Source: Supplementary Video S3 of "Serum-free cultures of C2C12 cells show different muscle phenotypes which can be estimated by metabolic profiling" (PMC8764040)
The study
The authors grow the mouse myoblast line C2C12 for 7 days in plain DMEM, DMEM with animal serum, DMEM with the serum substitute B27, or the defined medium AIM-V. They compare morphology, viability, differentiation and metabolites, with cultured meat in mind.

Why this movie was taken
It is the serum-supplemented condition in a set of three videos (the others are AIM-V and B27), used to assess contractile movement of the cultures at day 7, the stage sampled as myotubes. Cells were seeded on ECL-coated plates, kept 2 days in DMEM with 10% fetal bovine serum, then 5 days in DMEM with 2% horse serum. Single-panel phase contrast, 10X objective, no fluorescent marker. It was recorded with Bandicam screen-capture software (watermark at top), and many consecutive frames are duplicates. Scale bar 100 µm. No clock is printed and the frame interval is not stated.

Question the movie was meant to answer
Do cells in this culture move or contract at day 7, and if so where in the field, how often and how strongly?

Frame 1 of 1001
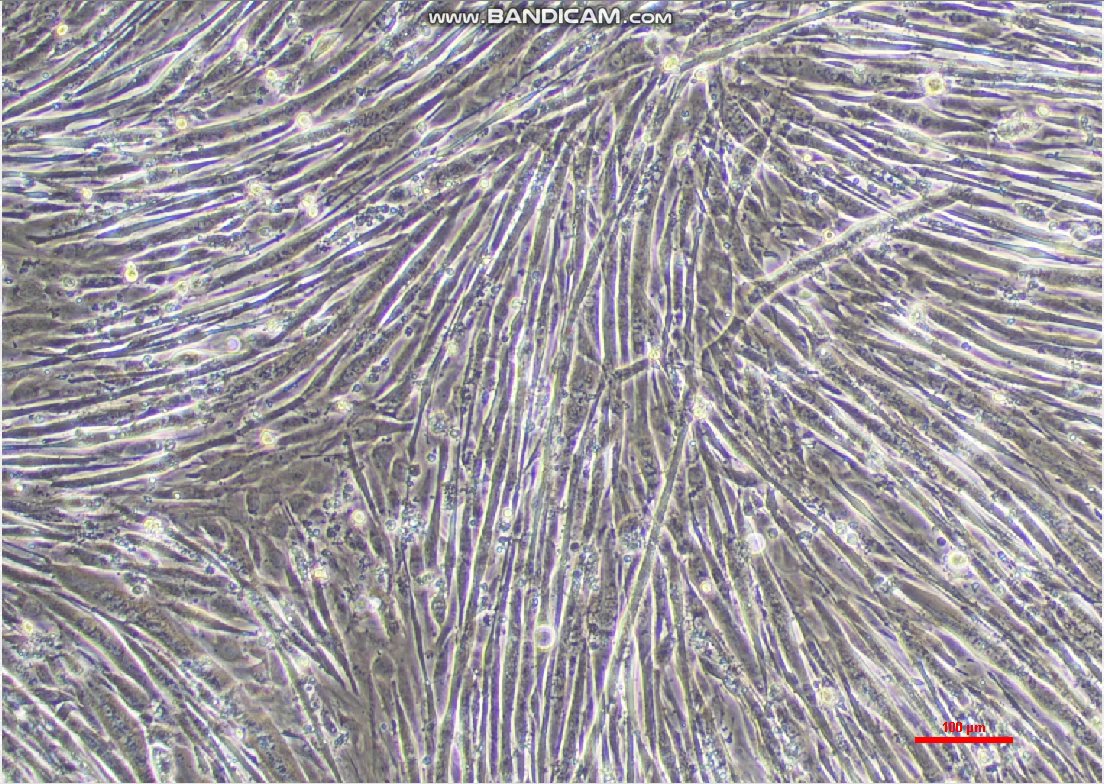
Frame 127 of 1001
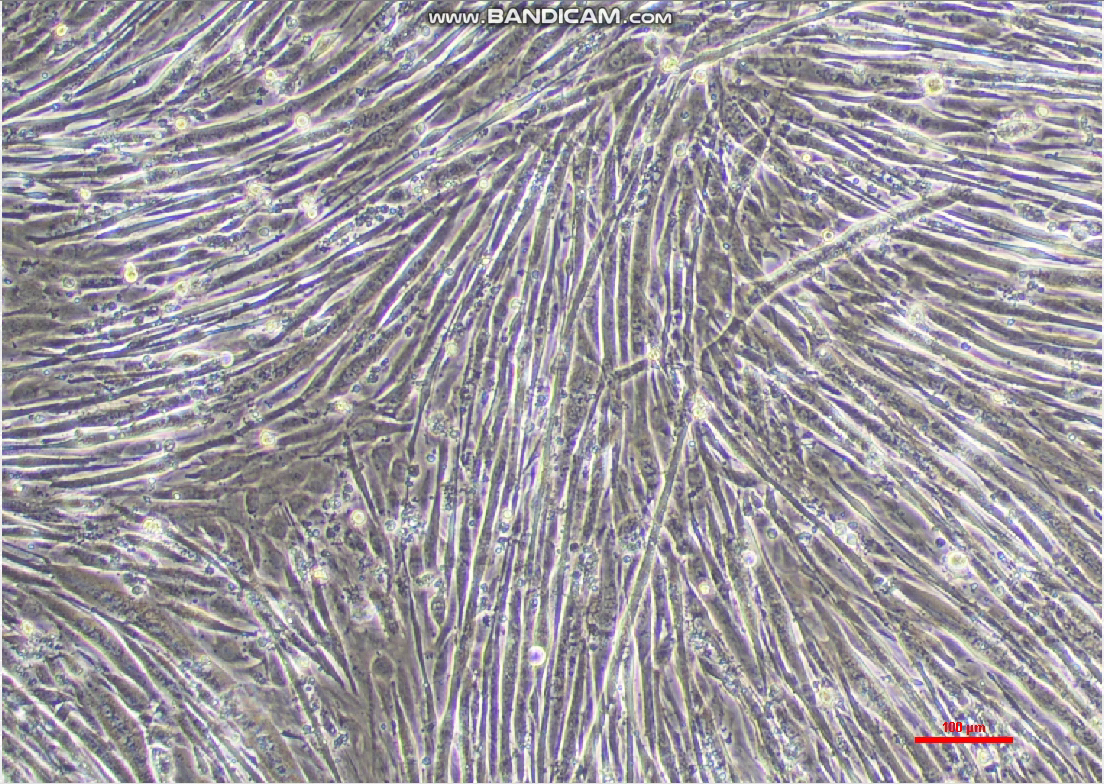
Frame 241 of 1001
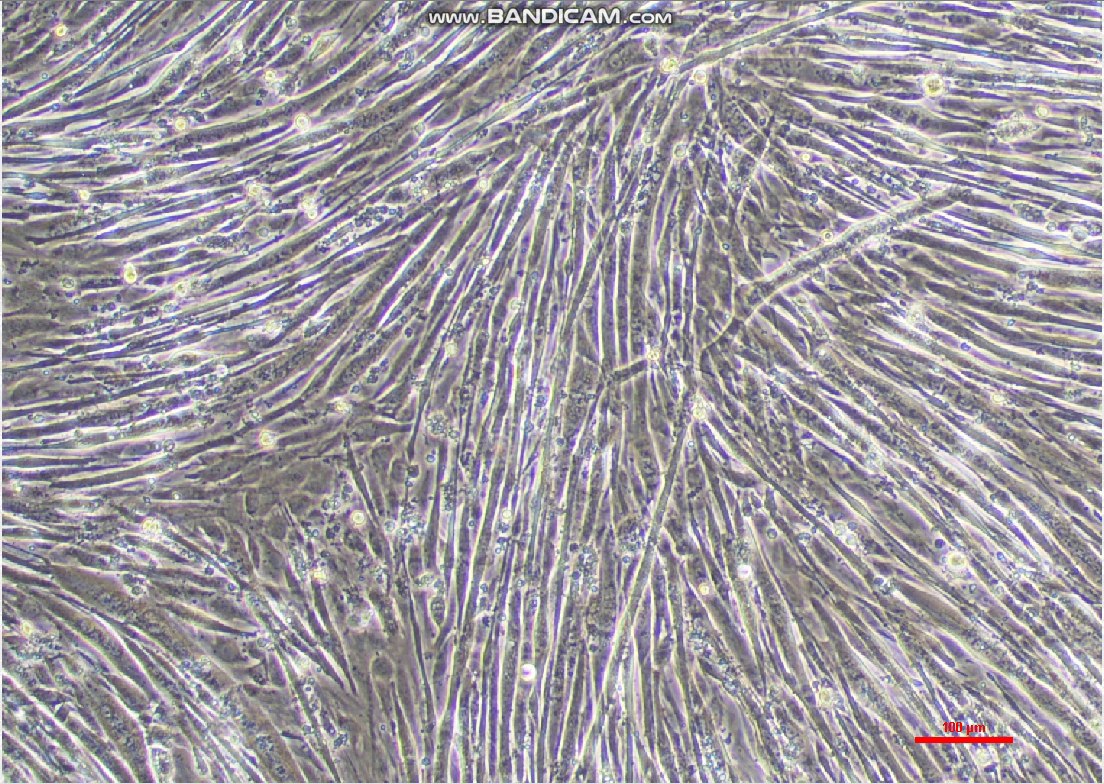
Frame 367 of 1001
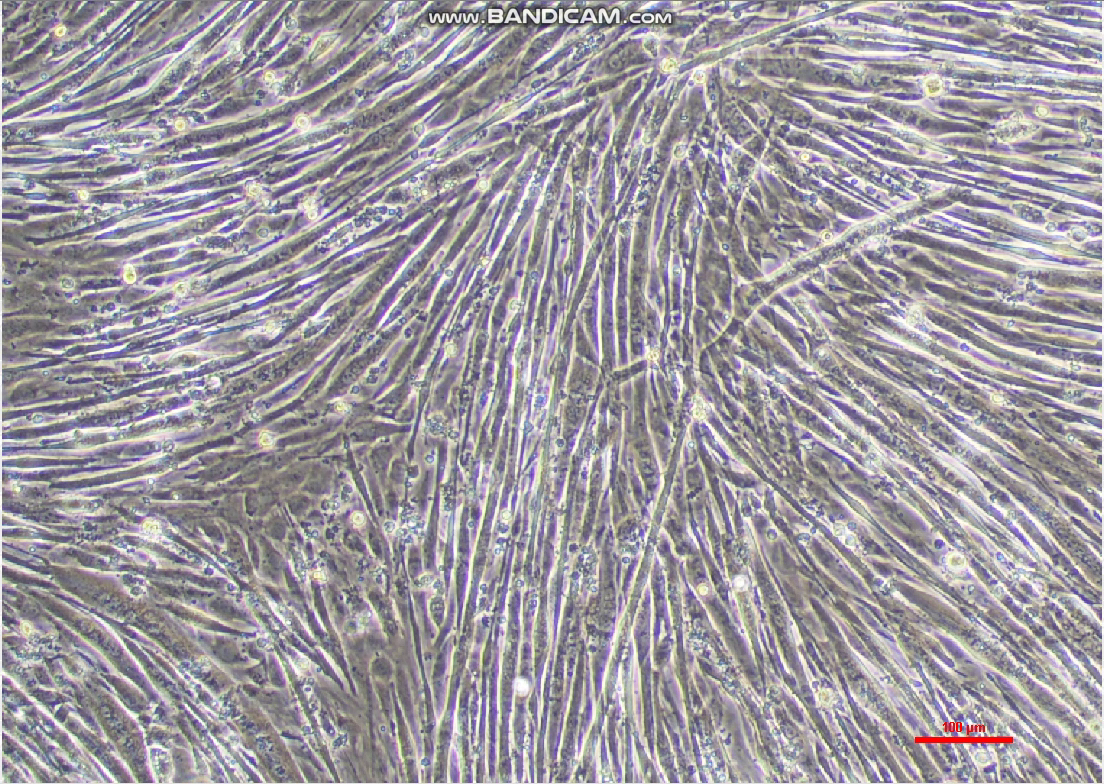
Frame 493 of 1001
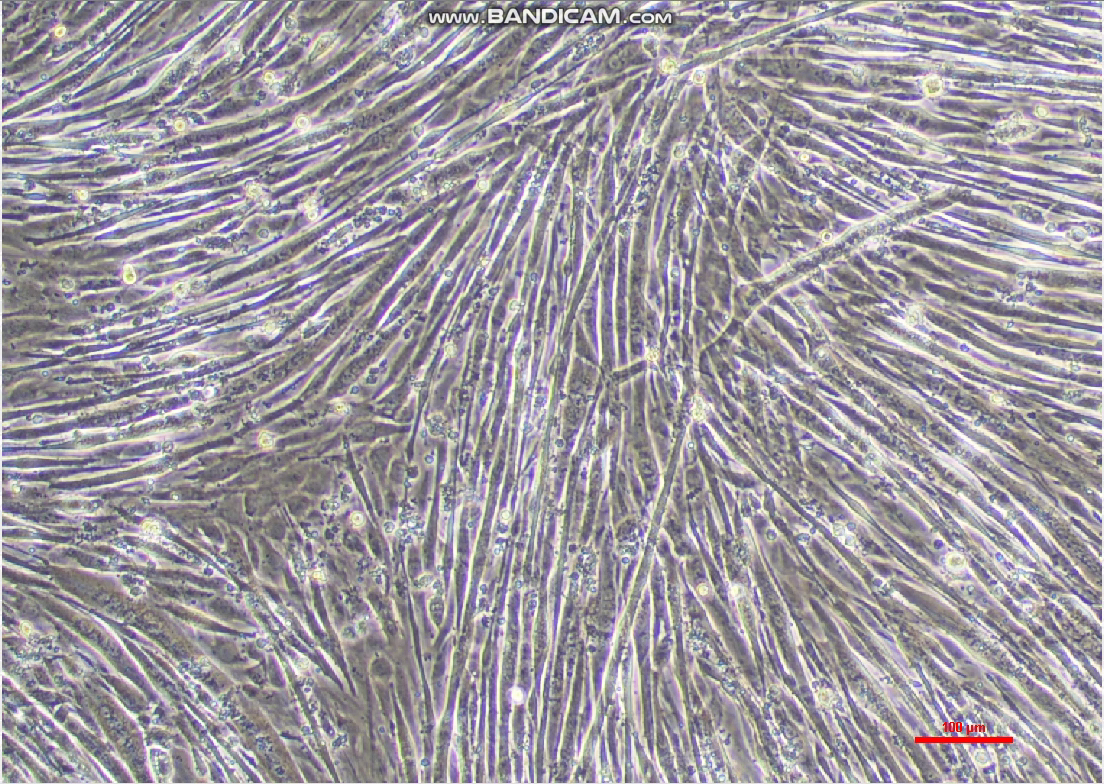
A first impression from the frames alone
A single inconspicuous strand paces steadily while the rest of the confluent sheet is silent. The notes record about 86 axial shortenings at a mean of one per 12 frames. Both halves move 1-1.5 µm toward the same mid-length point, with no loss of stroke. Opposed, reversible motion of the two halves needs local force production and cannot come from stage shake. Repetitive twitching in muscle normally reflects cyclic calcium release acting on sarcomeres, which is established knowledge; calcium and sarcomeres are not shown here. No neighbour joins over the whole movie, so this strand is probably an isolated self-pacing myotube and not part of an electrically coupled group. Several tightly packed thin myotubes acting as one cannot be excluded.

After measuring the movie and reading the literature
One muscle strand beats; its neighbours stay still
In a crowded dish of mouse muscle cells, one thin strand twitches 86 times in about half a minute while nothing else visible keeps time with it, and most of its shortening happens in a short stretch near its middle.

After a week in culture the C2C12 cells have fused into a dense carpet of myotubes. Almost all lie still; one narrow strand in the central bundle beats throughout. Tracking recovers 86 beats, one per 11.6 file frames, about 2.6 per second if the authors' 30 frames per second applies. The stroke does not fade, though the pace slows by several per cent, which screen capture might cause.

In 86 of 86 beats the upper part moves down while the lower part moves up, and both relax. They meet at one point, the same in both halves of the movie, and a relaxed-versus-relaxed control is flat. The motion dies away toward the ends of a unit about half a millimetre long. Shake, focus drift or compression cannot do this, so force is generated within the strand. The reader's observation holds.

The interpretation holds only in part. Nothing here reports calcium, voltage, sarcomeres or cell borders. Ninety of the 91 blocks that follow the beat form one patch, and the last lies in line with it, so no neighbour visibly joins. But many C2C12 myotubes hardly contract by themselves, and a neighbour could fire without moving. Electrical isolation is neither supported nor contradicted. One myotube cannot be told from a few packed together: the two moving lobes are offset sideways.

One detail is added. An evenly shortening strand with fixed ends would not move. Here a central stretch of about 48 µm shortens by 4-6% and carries about 85% of the convergence. It is not a clean single focus: two weaker shortening zones lie elsewhere, and neighbouring segments stretch by up to 2.3%. This is measured in one strand only.

AIM-V shows a similar isolated unit with opposed lobes in 87 of 87 detected beats. B27 instead shows irregular twitches shared across several joined strands. That makes 1 of 2 other movies, one field per medium. The contrast is the authors' own: weaker twitching in smaller areas for serum and AIM-V, with beating traces and contour maps in Supplementary Fig. 4, whose image I could not open.

Spontaneous contraction of cultured myotubes is established, and both coupled and independent myotubes have been described. The finding is real and ordinary. The strain profile is the only part I did not find in the source text, and uneven contraction along myotubes is already acknowledged.

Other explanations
1. Several packed or end-to-end myotubes acting as one. For: upper lobe at x about 518-542, lower at x about 506-524; moving width up to 36 px against the paper's 23±5 µm diameter; more than one shortening zone. Against: direction reverses within one column (x about 518-524) over about 40 px. About 0.35.

2. Neighbours excited in step but mechanically weak. For: C2C12 myotubes often lack ordered sarcomeres and hardly contract spontaneously (PMC4650824); cultured young myotubes can be electrically interconnected (PMC5095645). Against: nothing in this movie. About 0.3-0.4; compatible with the main reading and weakens only the 'not coupled' claim.

3. A hidden cell pulls a passive strand. For: single-plane phase contrast. Against: graded displacement over about 480 px and no second moving object resolved. About 0.03.

4. Shake, focus or compression. Against: opposed in 86 of 86 beats, null 0.03 px or less. Below 0.01.

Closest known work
Nearest: PMC8764040 (source; opened): same movie; small weak twitching area and beating signal reported. Direction of motion and strain along the strand not described in the passages read.

PMC6555731 (opened): C2C12 myotubes 'can spontaneously contract'; live movie of an α-actinin-labelled C2C12 myotube on patterned gelatin after 7 days. Same: spontaneous contraction of a C2C12 myotube. Differs: substrate; no field map in the passages read.

PMC4650824 (opened): C2C12 myotubes 'hardly exhibit the robust contraction spontaneously' under conventional culture; fits a mostly still sheet.

PMC5095645 (opened): spontaneous contraction and action potentials in rat myotubes; concomitant bursts suggest coupling in most cultures, and it cites earlier work finding myotubes independent.

PMC10427763 (opened): velocimetry of light-driven single primary mouse myotubes; methods mention heterogeneity of contraction along the muscle cell. Differs: driven, not spontaneous.

PMC12717204 (opened): spontaneous twitching after 3 weeks on gelatin gel. PMC9286833 (opened): not relevant.

Left as new: only the measured strain profile of this one strand.

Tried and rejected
First array load ran out of memory, rerun as 8-bit. Temporal-variance maps were confounded by drifting debris; replaced by regression on the beat. Search for other rhythms: only watermark and reference-step or drift peaks. Travelling wave: no lag resolved. My earlier statement that the flanks stretch by under 1% and shortening is confined to the centre was wrong; the bootstrap profile shows up to 2.3% local stretch and two weaker shortening zones. The docx supplement could not be opened as a figure. One script had a syntax error. Literature searches on coupling, local contraction and traction gave no closer match.

